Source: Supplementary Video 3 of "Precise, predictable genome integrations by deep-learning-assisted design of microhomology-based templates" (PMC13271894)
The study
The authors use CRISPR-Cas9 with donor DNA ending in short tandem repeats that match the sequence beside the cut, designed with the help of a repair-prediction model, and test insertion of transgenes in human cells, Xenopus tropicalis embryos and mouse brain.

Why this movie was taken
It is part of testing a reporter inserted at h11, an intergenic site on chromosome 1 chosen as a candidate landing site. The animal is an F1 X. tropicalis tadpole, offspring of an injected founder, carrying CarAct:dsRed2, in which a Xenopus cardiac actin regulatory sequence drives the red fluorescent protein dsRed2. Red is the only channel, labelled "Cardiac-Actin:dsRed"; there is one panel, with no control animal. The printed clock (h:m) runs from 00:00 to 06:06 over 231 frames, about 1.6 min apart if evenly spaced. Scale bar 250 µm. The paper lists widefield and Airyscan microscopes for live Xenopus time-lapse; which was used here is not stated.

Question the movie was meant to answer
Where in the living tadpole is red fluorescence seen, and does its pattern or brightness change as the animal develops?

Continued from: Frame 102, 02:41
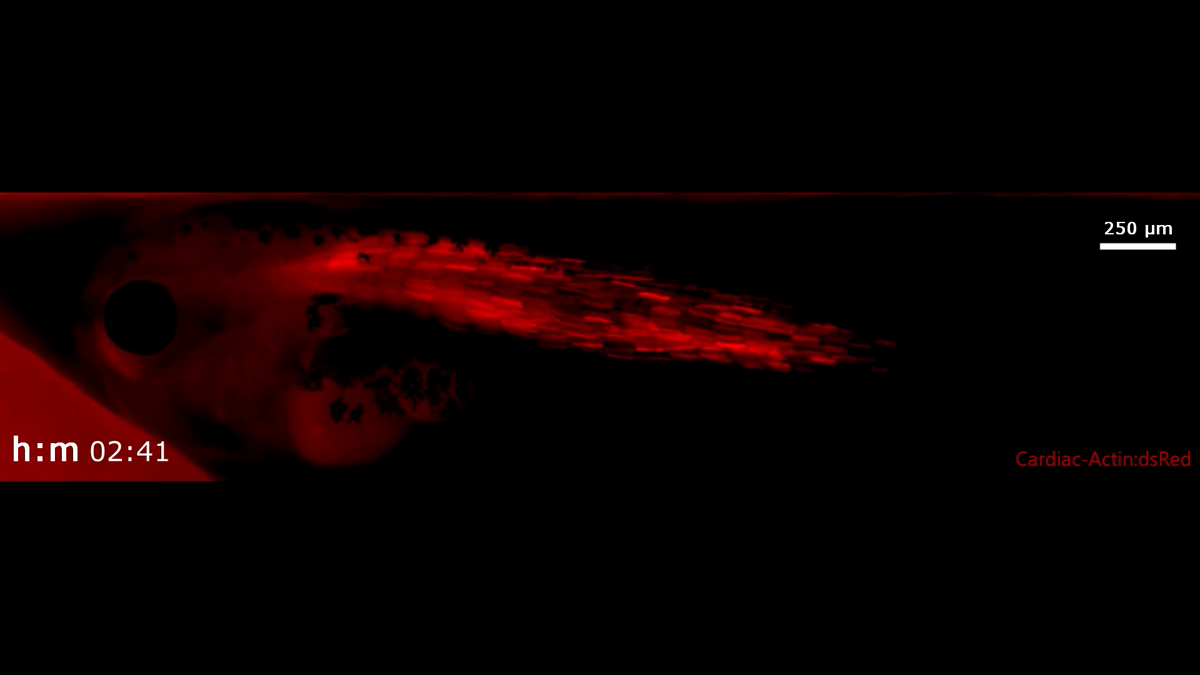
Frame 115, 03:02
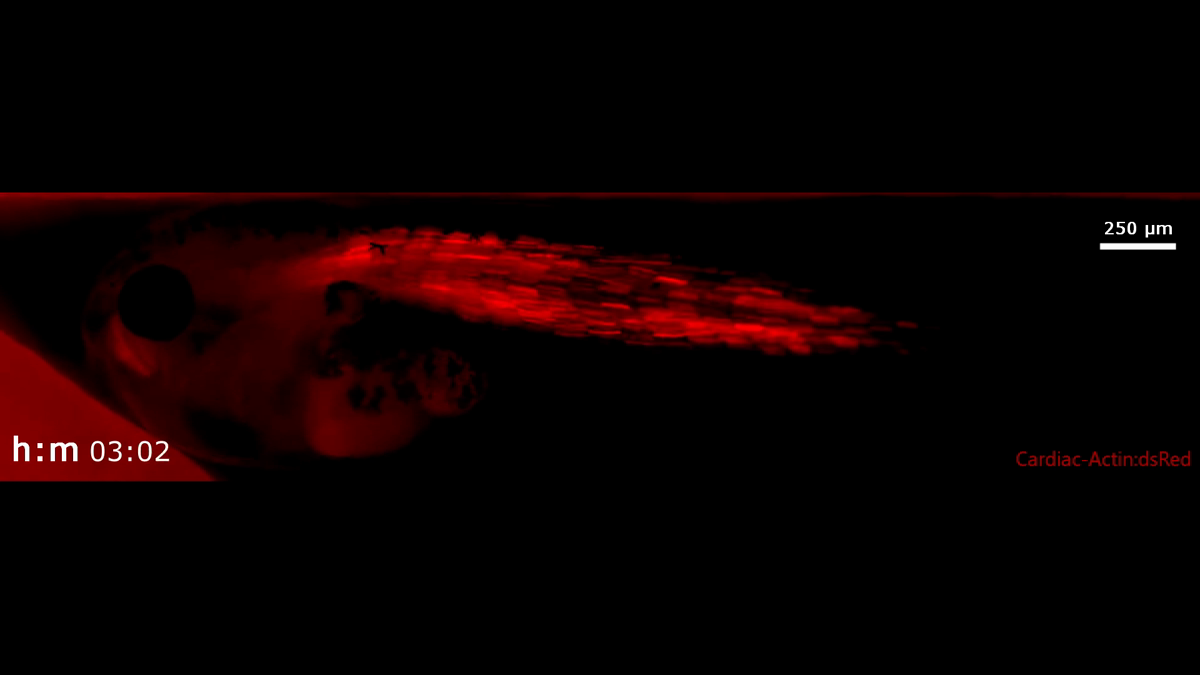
The presumed head muscle takes shape: the crescent beneath the eye brightens at 02:43 and becomes a defined oblique band by 02:52. The earlier gradual rise, seen while the surrounding haze fell, suggests dsRed2 accumulating in a jaw or eye muscle, and the turn of the head at 02:52 probably gives a clearer view of it.

That turn is the largest posture change so far, carrying the eye about 50 µm tailward and 50 µm dorsally and lifting the tail. Anterior trunk fibres sharpen as some tail fibres broaden, as tilt through focus would cause. Even so, two followed tail fibres separate from 597 to 612 µm, while the eye-to-rear distance rises only slightly, from 2.28 to 2.29 mm, because the eye moved back too.

The farthest established dorsal fibre brightens by about a fifth, and another very faint one becomes visible behind it at 02:52. Muscle differentiating farther tailward fits this, with tilt as an alternative. The ventral throat shows a dark patch and no bright heart chamber.

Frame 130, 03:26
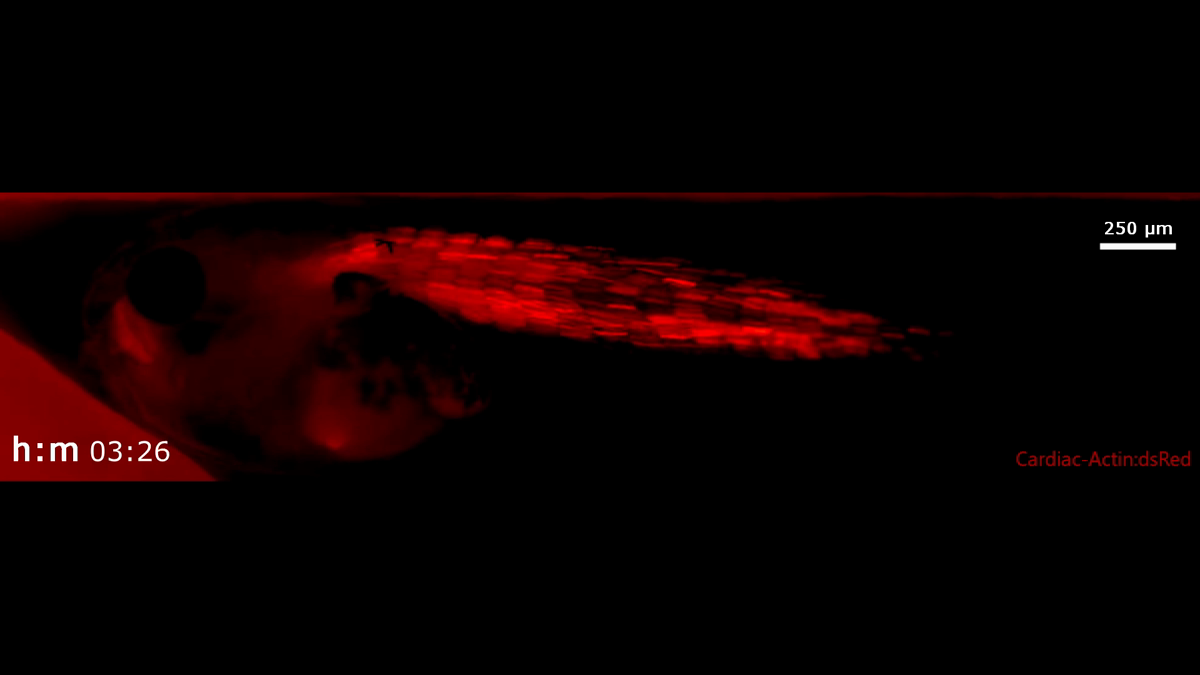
A new tail fibre joins the reporter pattern about 100 µm behind the previous rearmost bright one. A trace at first, it is distinct at 03:04 and several times brighter by 03:13, while the fibre ahead of it moves only about 33 µm and also brightens. A younger fibre reaching visible dsRed2 levels fits well, since muscle matures from head to tail; tilt may have helped reveal it. The eye-to-rear distance measured between established landmarks stays near 2.29 mm, so this tailward extension of the signal is recruitment, not displacement.

The band below the eye broadens into parallel strands with a darker cleft, as bundled jaw or eye muscle would, and keeps brightening. A fainter glow appears in the throat below it, in about the place of throat muscle. An older animal from the same h11 line carries dsRed2 in jaw and throat muscles, which supports both readings.

The eye rises about 50 µm, so the animal also rolls. At 03:13 a small compact spot appears at the lower front of the gut. No heart chamber is visible.

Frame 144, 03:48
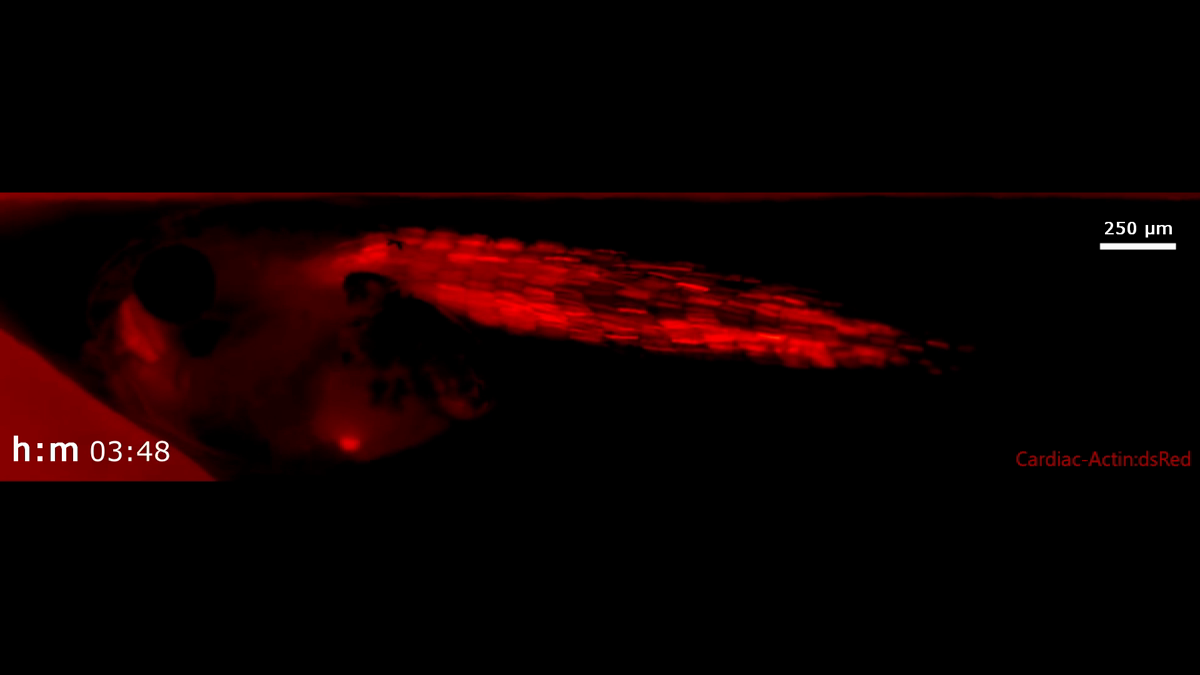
The axial muscle extends and the head muscle keeps filling with reporter. The eye moves about 26 µm tailward, the front of the trunk about 33 µm and a followed rear fibre about 56 µm, while two tail fibres separate from 617 to 637 µm. Eye-to-rear distance grows from 2.29 to 2.32 mm. Extension within the tail, more than a slide or roll, explains this pattern, although the rear also dips ventrally.

The recently added dorsal fibre at the rear brightens slightly and a ventral neighbour more clearly, so the newest signal is being consolidated. The bundled muscle beneath the eye gains about 15%, and the throat glow below it also rises.

The compact spot at the lower front edge of the gut brightens in each new picture, at 03:28, 03:37 and 03:48, from a weak condensation to one of the brightest points in the animal. It travels with the gut. A rounded organ coming into view, or concentrated autofluorescent gut contents or bile, is possible; nothing here identifies it as heart.

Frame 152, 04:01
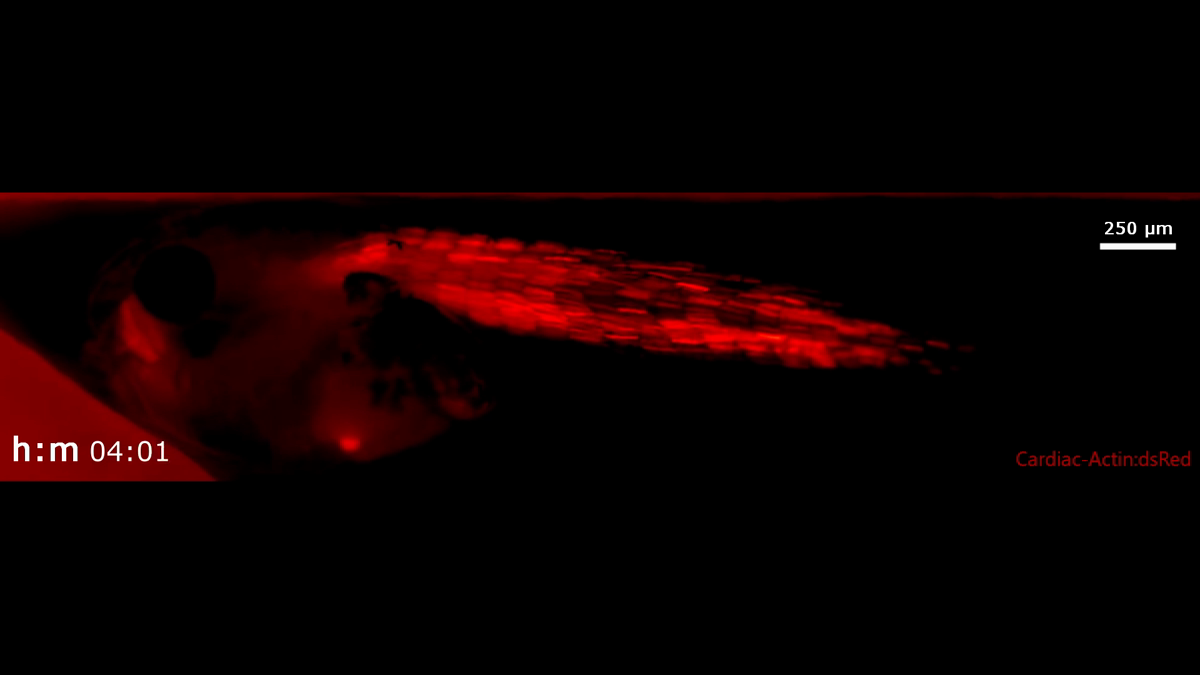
The tadpole gives no new evidence between 03:48 and 04:01, because a single picture is repeated. The lack of elongation, brightening and motion cannot count against growth or dsRed2 synthesis, and the steady gut spot cannot count against a beating heart.

The picture shows the reporter's present reach: a dense band of trunk and tail fibres, several sparse fibres beyond it, a bundled muscle beneath the eye and a weaker throat glow below that. The compact bright spot lies at the lower front of the gut, well behind the throat. The tissue between throat and gut, where a heart would be expected, is dark.

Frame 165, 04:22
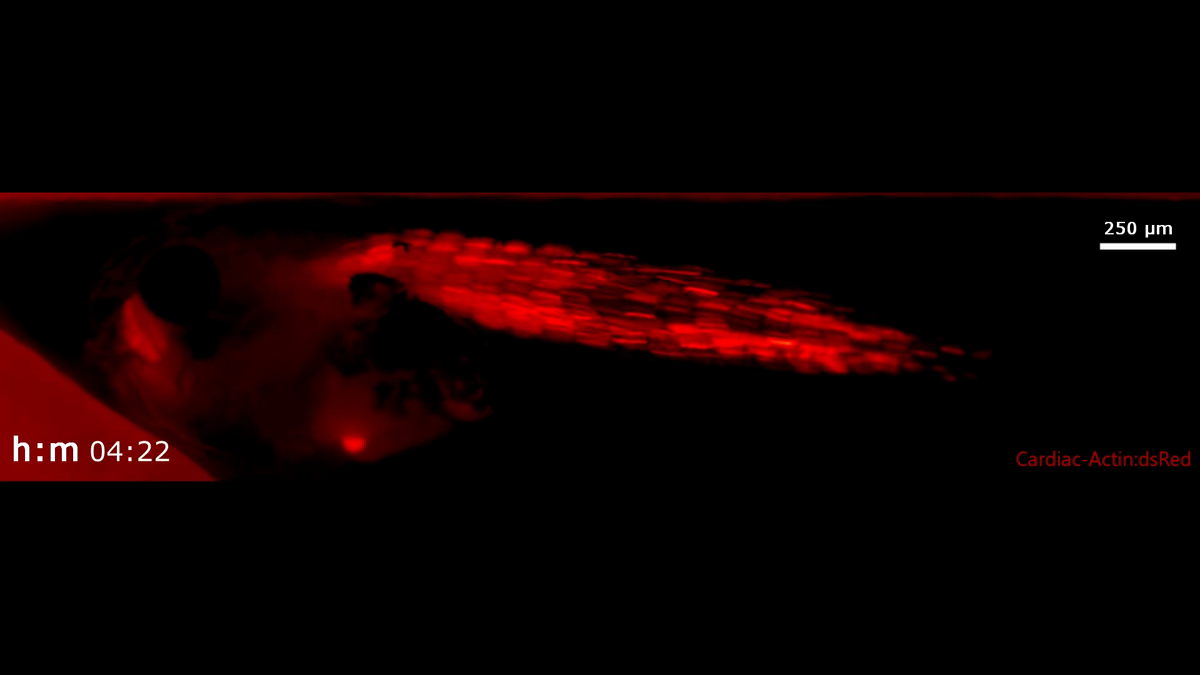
The tail's newest fibres keep gaining reporter. The rearmost dorsal fibre brightens by about 40% over the two new pictures, at 04:03 and 04:12, and its ventral neighbours brighten as well. The densest tail fibres gain less, but many are already near the top of the display range, so further dsRed2 there would be hidden.

The axis continues to lengthen. The eye moves about 13 µm tailward, the front of the trunk about 16 µm, a followed rear fibre about 40 µm and the newest fibres nearly 50 µm; two tail fibres separate from 637 to 644 µm. Displacement that grows along the tail fits axial growth, with some straightening as the tail dips ventrally.

The bundled muscle beneath the eye brightens by about 12%, in keeping with continued differentiation. The compact spot grows brighter and slightly larger while travelling with the gut, consistent with a structure in the viscera. No heart chamber emerges.

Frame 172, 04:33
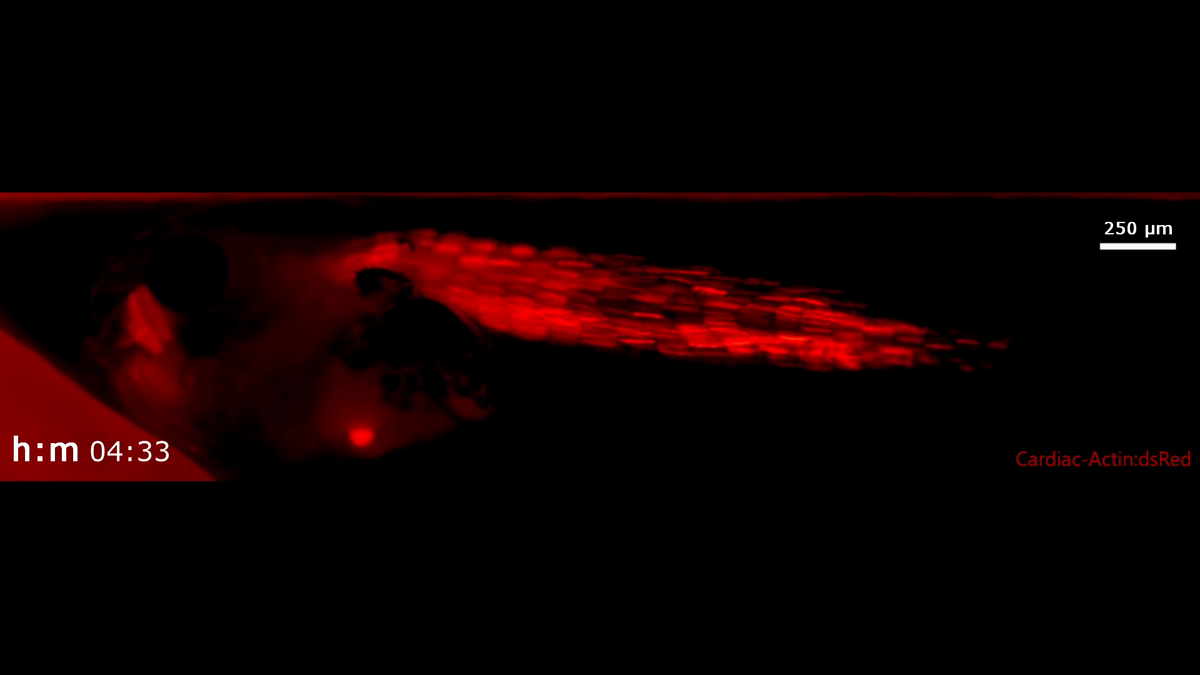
Reporter rises in the youngest tail muscle and in the throat. The rearmost dorsal fibre brightens from the last interval in both new pictures, at 04:24 and 04:33, gaining about 70% in all; the larger gain comes with the second picture, when the tail also rises toward level. Accumulating dsRed2 and better focus probably both contribute. Finer parallel strands in the tail at 04:33 are mainly a matter of tilt.

Two followed tail fibres separate from 644 to 659 µm and the eye-to-rear distance grows from 2.35 to about 2.38 mm, continuing the extension. The eye moves about 20 µm tailward and 40 µm dorsally, so the head turns too.

Below the compact oblique band under the eye, the throat glow brightens and becomes a rounded mass with faint oblique lines. That suits another jaw or throat muscle filling with reporter. It lies well forward of the belly and gives no specific evidence of heart. The gut spot looks rounder and its brightness has reached the display limit.

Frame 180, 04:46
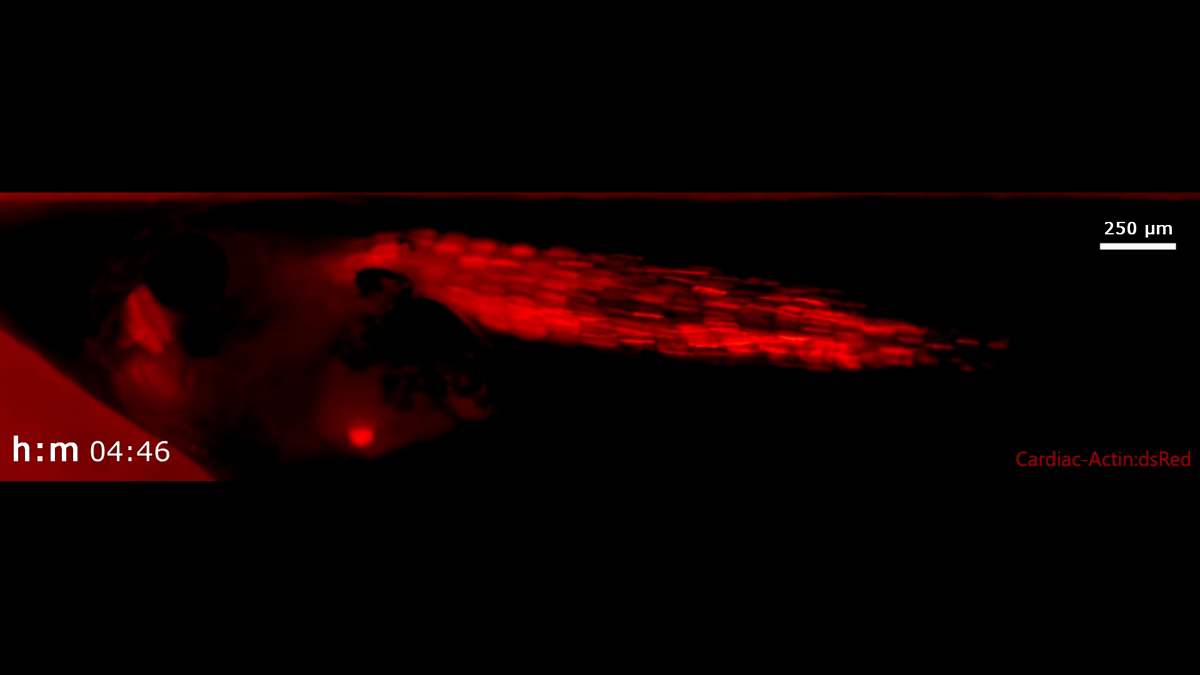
The tadpole cannot be followed between 04:33 and 04:46, because the same picture is shown throughout. Stillness here is not evidence of a held posture, paused growth, stable dsRed2 or a structure that does not beat.

The picture supports the reading of cranial muscle: the bundle beneath the eye is compact and strongly labelled, and the rounder glow below it contains faint oblique lines, as muscle bundles in the throat could. The compact ventral spot sits within the lower front of the gut. Its identity stays open between a visceral structure such as gallbladder and a heart ventricle, although its separation from the throat and its place in the gut mass favour the first.

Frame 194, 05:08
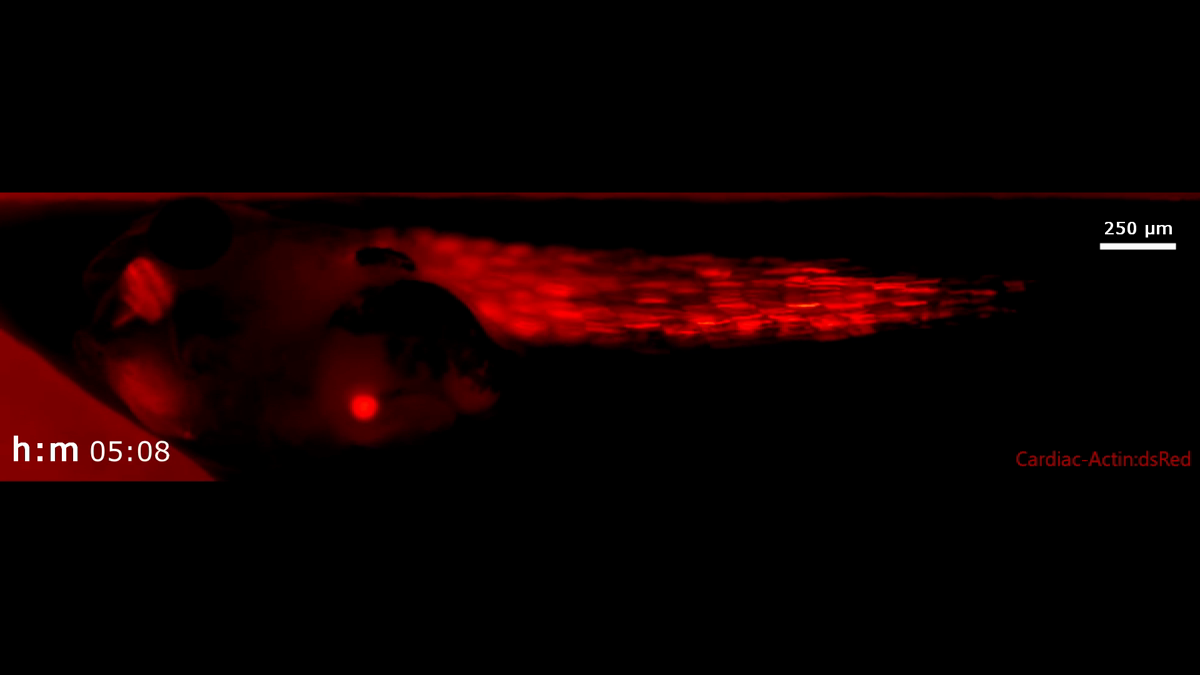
The tadpole makes its largest roll yet, which brings its head muscles into clearer view. Between the pictures at 04:48 and 04:57 the eye rises about 85 µm; over the whole interval it rises about 130 µm, the belly spot about 95 µm, and the tail swings up to nearly horizontal. The bundle beneath the eye now shows clear parallel strands with a thin slip running forward from its base, and the throat glow lengthens with oblique lines. Both look like jaw and throat muscle.

Growth continues beneath the posture change: two followed tail fibres separate from 659 to 672 µm. Several rear fibres become distinct along the dorsal edge, and a very faint one is visible behind the former last fibre. Here the roll is as likely a cause as newly expressed dsRed2. Anterior trunk fibres blur with tilt.

The ventral spot becomes a smooth disc roughly 80-90 µm across, set within the gut mass about 0.7 mm behind the throat glow. A visceral organ such as an autofluorescent gallbladder fits better than a heart, which should lie in the dark region between. No picture resolves a beat.

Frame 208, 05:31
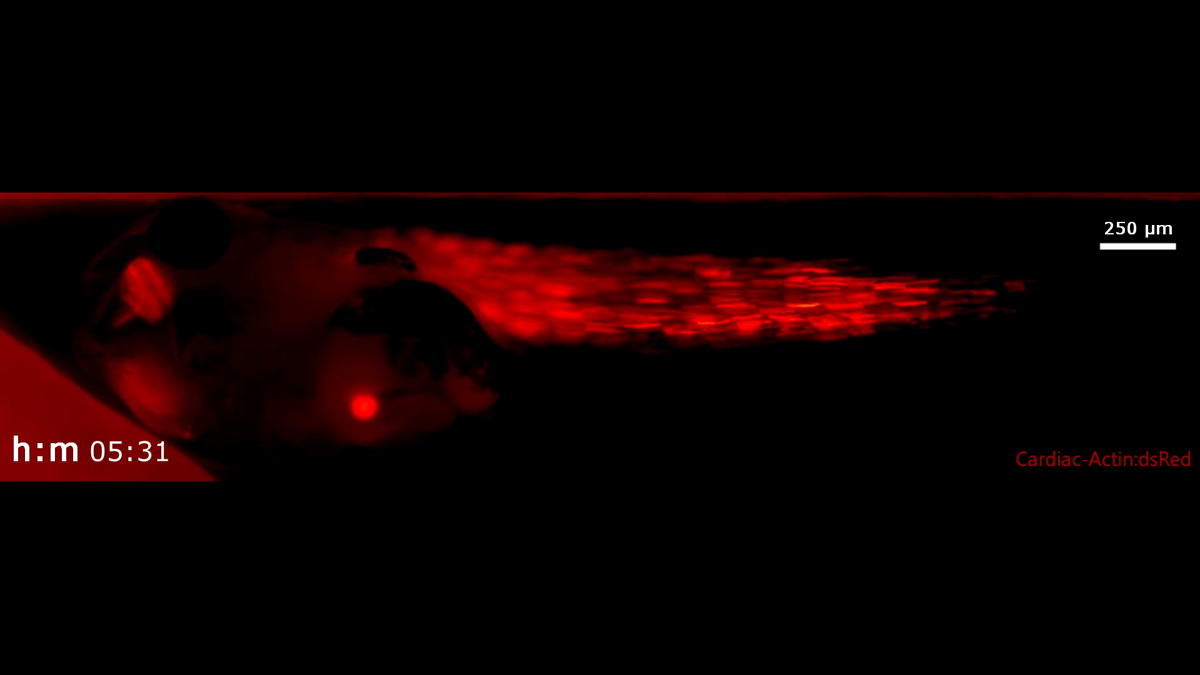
The tadpole is represented by one picture from 05:08 to 05:31, the longest repeat in the movie. It therefore sets no limit on how fast the axis grows or on how much dsRed2 is being made, and says nothing about whether the animal lay still.

The picture shows the jaw bundle with clear strands, the throat muscle as a broad glow with oblique lines, and dense trunk and tail fibres thinning to a few separate ones at the rear. The ventral disc has a fairly crisp rim, but a single exposure cannot show whether it beats, and its core is at the display limit. Its place within the gut mass, rather than any steadiness, is the reason to favour gallbladder or another visceral structure over a heart.

